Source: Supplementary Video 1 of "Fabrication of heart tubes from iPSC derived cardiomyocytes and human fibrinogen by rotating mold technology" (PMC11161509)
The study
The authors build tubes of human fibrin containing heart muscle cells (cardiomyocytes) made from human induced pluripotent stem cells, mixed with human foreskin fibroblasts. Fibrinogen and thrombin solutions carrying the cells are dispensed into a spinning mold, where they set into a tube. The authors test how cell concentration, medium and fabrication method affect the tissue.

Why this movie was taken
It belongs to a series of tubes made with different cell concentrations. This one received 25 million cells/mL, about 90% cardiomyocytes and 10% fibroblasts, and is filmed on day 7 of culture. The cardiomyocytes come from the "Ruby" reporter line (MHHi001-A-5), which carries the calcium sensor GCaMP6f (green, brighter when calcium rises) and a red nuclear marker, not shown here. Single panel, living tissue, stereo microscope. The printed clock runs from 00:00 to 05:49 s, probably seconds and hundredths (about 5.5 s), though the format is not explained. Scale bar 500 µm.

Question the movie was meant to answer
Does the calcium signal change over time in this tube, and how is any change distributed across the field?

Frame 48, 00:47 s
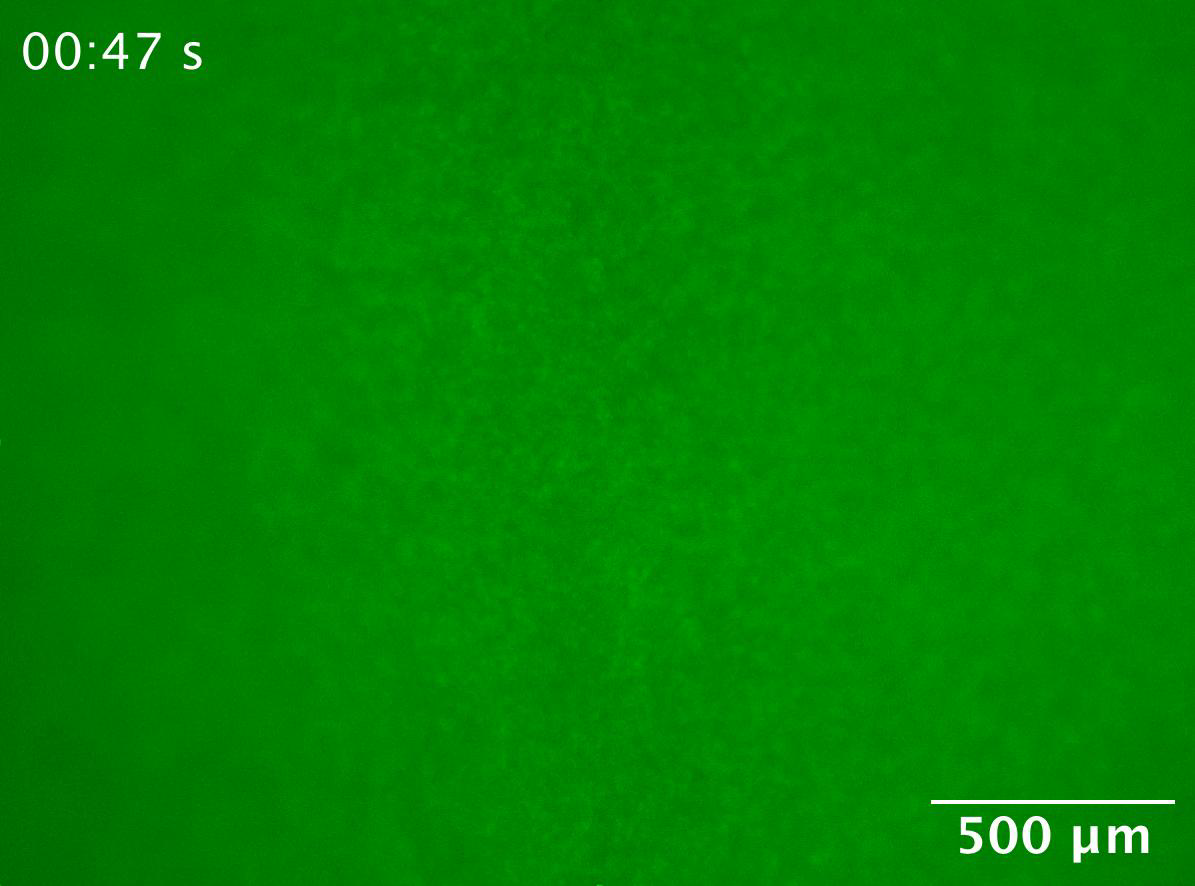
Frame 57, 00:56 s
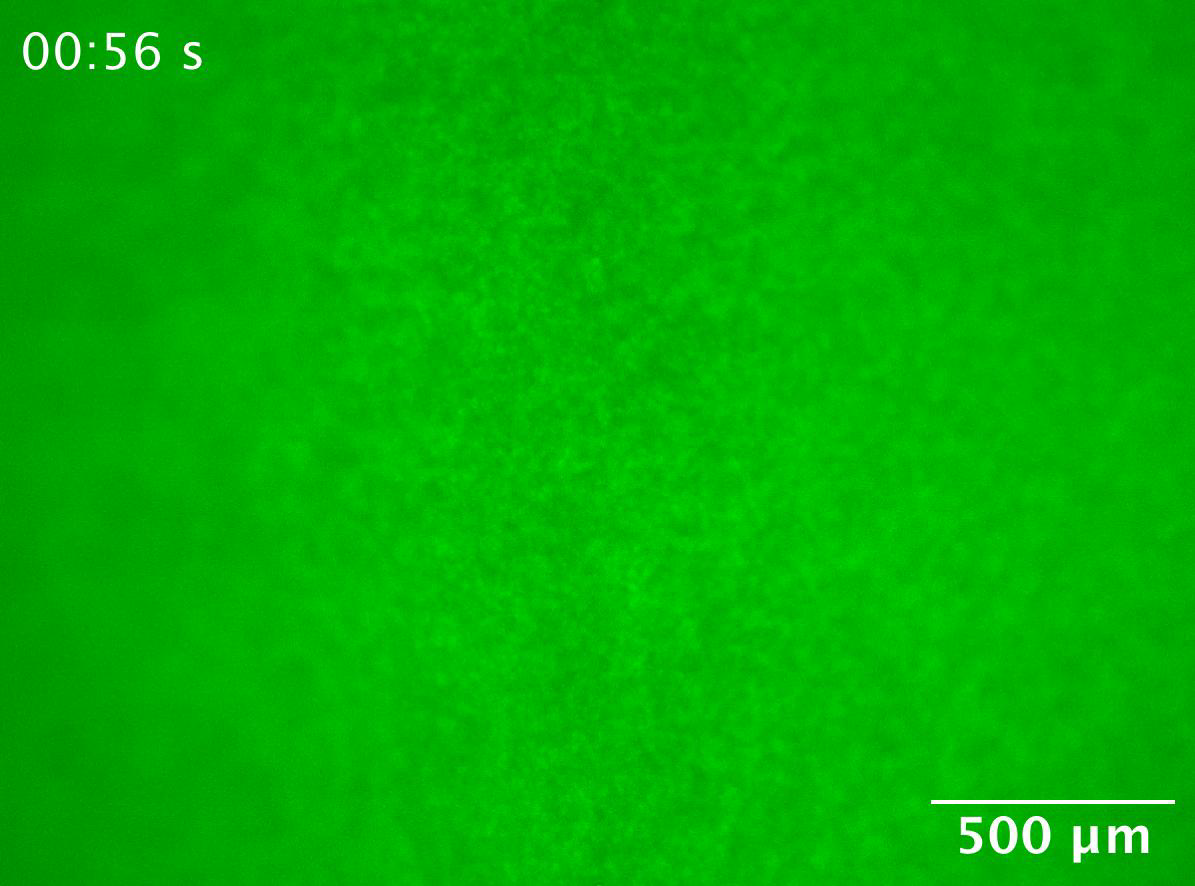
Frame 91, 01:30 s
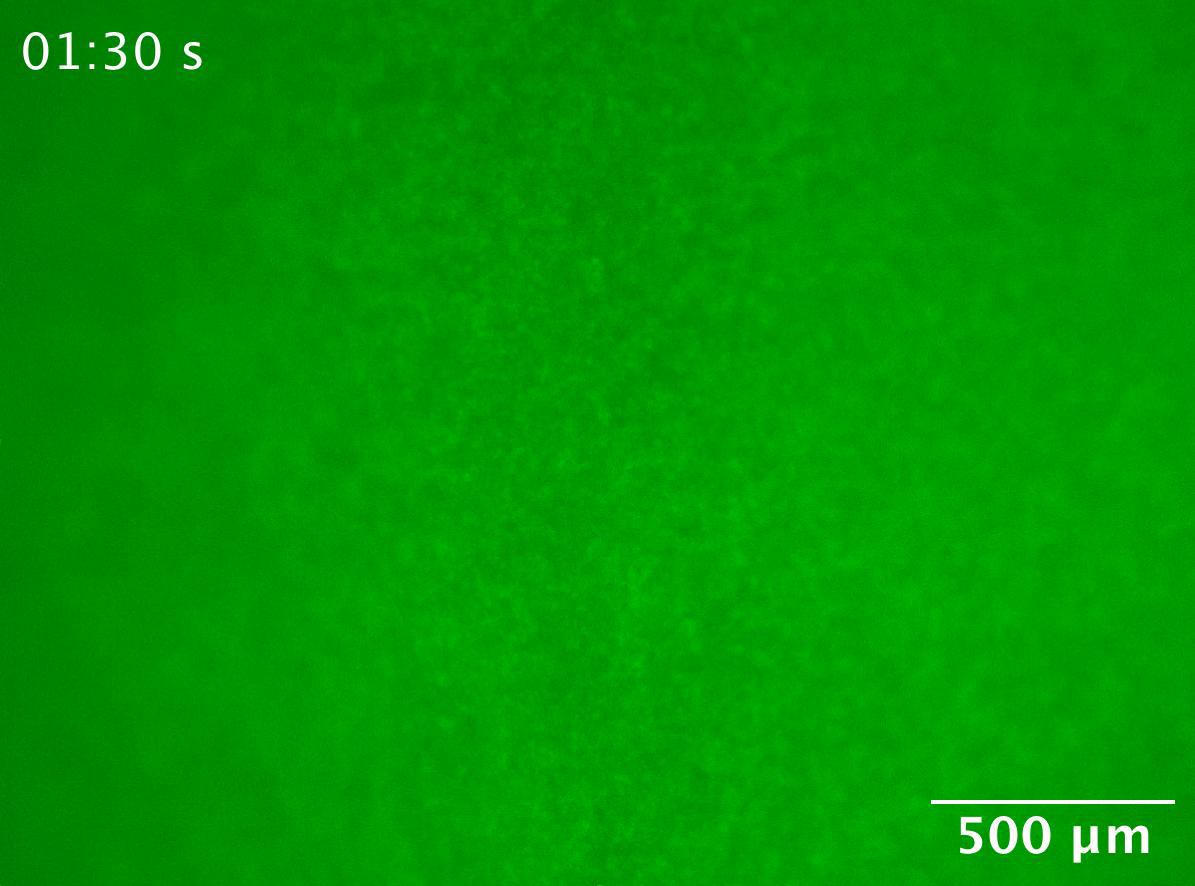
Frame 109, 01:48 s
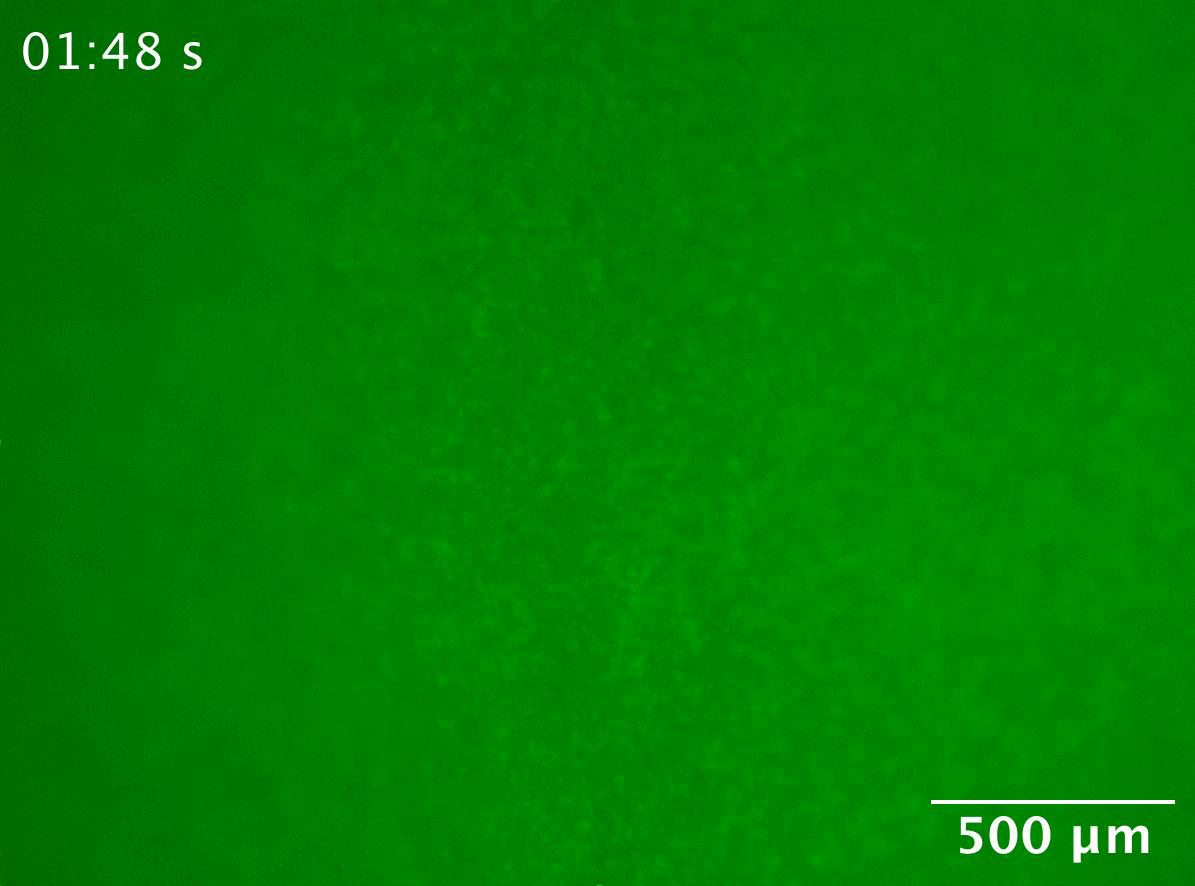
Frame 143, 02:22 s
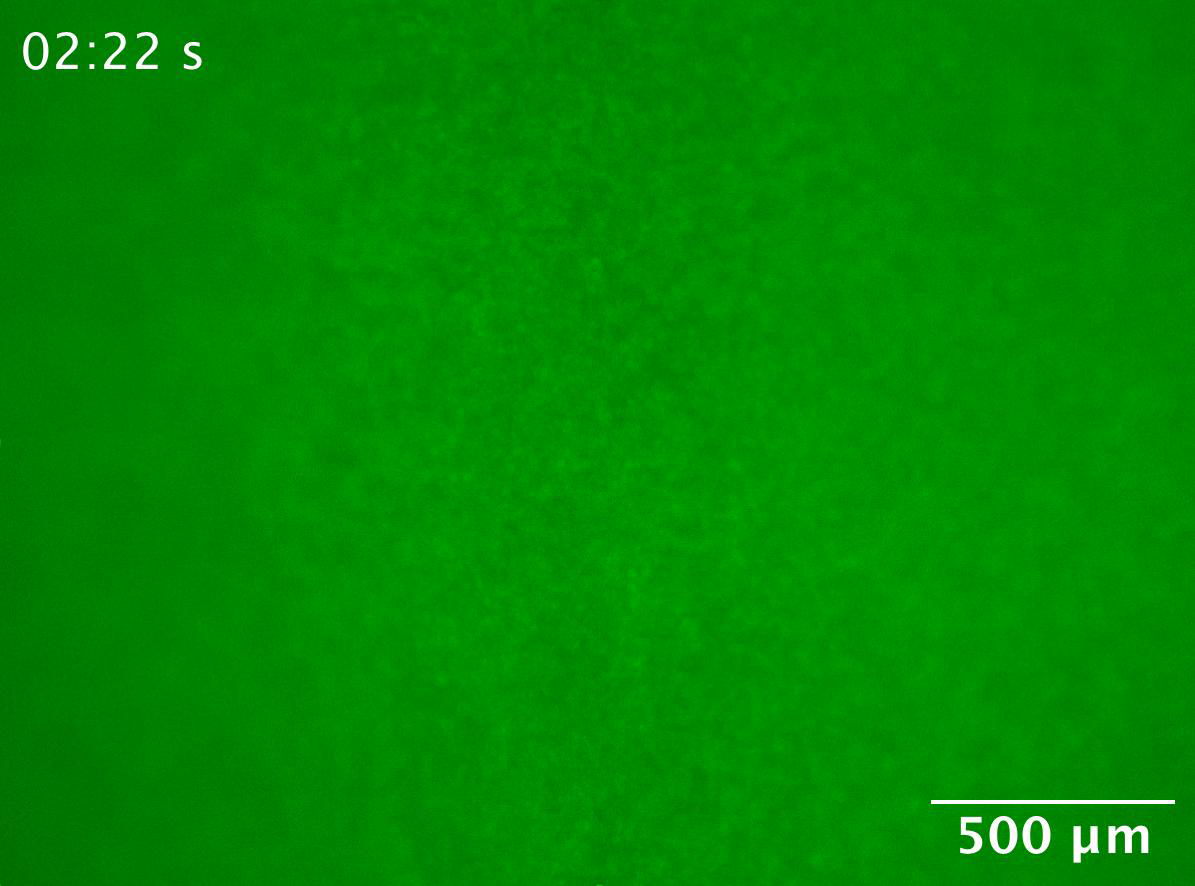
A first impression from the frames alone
The same activation order repeats in all four beats, so excitation probably enters from the flank side. Frames, as measured in the notes: at the foot of each upstroke (00:47, 02:22, 03:57, 05:23) the flank gains more than the opposite edge. In the next image of the first three beats the gains are nearly even, and in the fall the flank is further along. A short delay predicts that sequence; a stronger local transient does not. Inference: a stable source outside or at the edge of the field drives a slightly oblique wave along or around the tube. The lag is estimated at a few tens of milliseconds, below the roughly 0.14 s refresh, so the order is firmer than any speed. The flank is also out of focus, so its signal may average deeper tissue.

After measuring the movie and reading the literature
Each "synchronous" heartbeat crosses the tube corner to corner
In one lab-made tube of human heart cells reported to flash in synchrony, the calcium signal started about 0.04 seconds earlier at one corner of the picture than at the opposite corner, in the same order in all four filmed beats, as if a pulse were entering from outside the view.

The authors present this tube as synchronised, and at the pace of their four-region traces it is. The question is whether one part of the tissue is regularly first.

What cannot be tested comes first: the source lies out of view, and no movie rotates the camera or paces the tube from a known end. What follows concerns one tube and four beats.

In 4 of 4 upstrokes, one part is first. The movie runs at 60 frames per second, but the picture changes only every 0.143 s, giving 42 images of a 1.54 s rhythm. At the foot of each upstroke the upper left has gained most of its own range and the lower right least: 27% against 20% from left to right at frame 48, with the same order at 143, 238 and 324. Because beats were caught at different phases, a delay shorter than the refresh can be estimated: 38 ms in the rise and 34 ms in the fall, maps correlating 0.96. Fitted separately, the four beats give nearly the same map.

Equal delay in rise and fall matters. Brighter cells would give no lag, a display curve opposite signs, and slower calcium handling a larger lag in the fall; simulations confirm this. Row readout gives a lag on one image axis only. Motion, saturation and torn frames are negligible.

The best explanation, about 75% likely, is a calcium wave following conducted excitation from a site beyond the upper-left corner. The reader's "flank side" is only partly right: at the left the delay runs mostly downward. The apparent speed, 5-6 cm/s, is rough. Three results count against certainty. Wall layers with different timing (Fig. 4j), mixed unevenly, would look the same. Lag correlates 0.71 with baseline brightness. A quadratic correction changes the fall map.

A second tube (Video 3) has the bottom ahead in 8 of 8 scored beats, but the fit is poor and readout is not excluded. The static-cast tube has no shared beat, and Video 4 has no calcium signal.

The paper plots these signals (Fig. 3g,h) but reports no order, delay, source or velocity. Spontaneous propagation in engineered human heart tissue is well known; the nearest case is an activation map in rings (PMC6946709). This is a new case of an expected behaviour: here "synchronised" means a delay of about 40 ms across the field. High-speed filming with the camera rotated, and pacing from the other end, would settle it.

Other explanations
1. Depth or layer mixing (about 0.12, strongest rival). RMT walls have separate cell-dense layers (Fig. 4j). A simulated mix of two layers 60 ms apart whose share varies over the field gives rise 15.7/17.5 and fall 16.3/18.7 ms, indistinguishable from the data. Against: it needs a mixing gradient along the oblique lag direction, while focus changes mainly left to right. Even so, the layers would differ in timing in a fixed order.
2. Camera readout (about 0.05 as the whole explanation). A simulated row readout gives lag on one axis only (-0.1 across, 29.7 down); SV1 has both, and the within-row rise and fall maps correlate 0.92. It could still alter one component and so the speed. Sensor type is not stated in the Methods passage read.
3. Graded local kinetics (about 0.05). Fall-only and both-phase versions fail.
4. Amplitude, gamma or saturation (under 0.03). See simulations; no saturation. The baseline correlation of 0.71 is the point in its favour.
5. Motion (under 0.02). Shifts at most about 0.6 px.
6. Repeated or torn frames (under 0.01). Repeats exist and were collapsed; switches are clean.

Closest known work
Nearest: PMC6946709 (opened, passages), ring-shaped hPSC engineered heart tissue with an activation map during spontaneous beating from an earliest to a latest site; paced CV 21.4 cm/s ventricular and 4.1 cm/s atrial. Same: spontaneous excitation crosses engineered tissue in order. Differs: collagen ring, action-potential mapping. Left as new: only that a rotating-mold fibrin tube, called synchronised, has an order too.
PMC5705709 (opened, passages): hiPSC-CM cardiopatches, uniform propagation under point pacing, CV rising over 3 weeks to about 25 cm/s. Differs: flat, paced, optical mapping.
PMC7031392 (opened, passages): hiPSC-CM rings with spontaneous circulating waves, GCaMP3 at 30 frames/s. Differs: reentry in rings.
PMC5371992 and PMC8811174 (opened, passages): tubular hiPSC heart tissues; keyword search found no in-tube propagation map.
PMC9830584 (opened, passages): activation maps of hiPSC-CM layers at 100 fps; the normal method.

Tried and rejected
First lag fit mis-indexed the short first hold (residual 49 ms) and gave smaller rise lags (12 and 16 ms); replaced by a check.
SV3 was fitted three times. Bottom led top each time, by about 38-73 ms, but the refresh fit is poor (13-74 ms residual), individual beats vary from 34 to 86 ms, rise and fall differ in size in the last fit (-73 against -38 ms), and within-row rise/fall correlation is only 0.21. A top-first row readout would give this sign, although the span is larger at the left than at the right. No speed is claimed.
Measurements against the reading: quadratic term changes the fall map; lag-baseline correlation 0.71; the two-layer simulation cannot be told apart from delay.
A wavefront could not be followed directly: one refresh (143 ms) is longer than the whole lag.

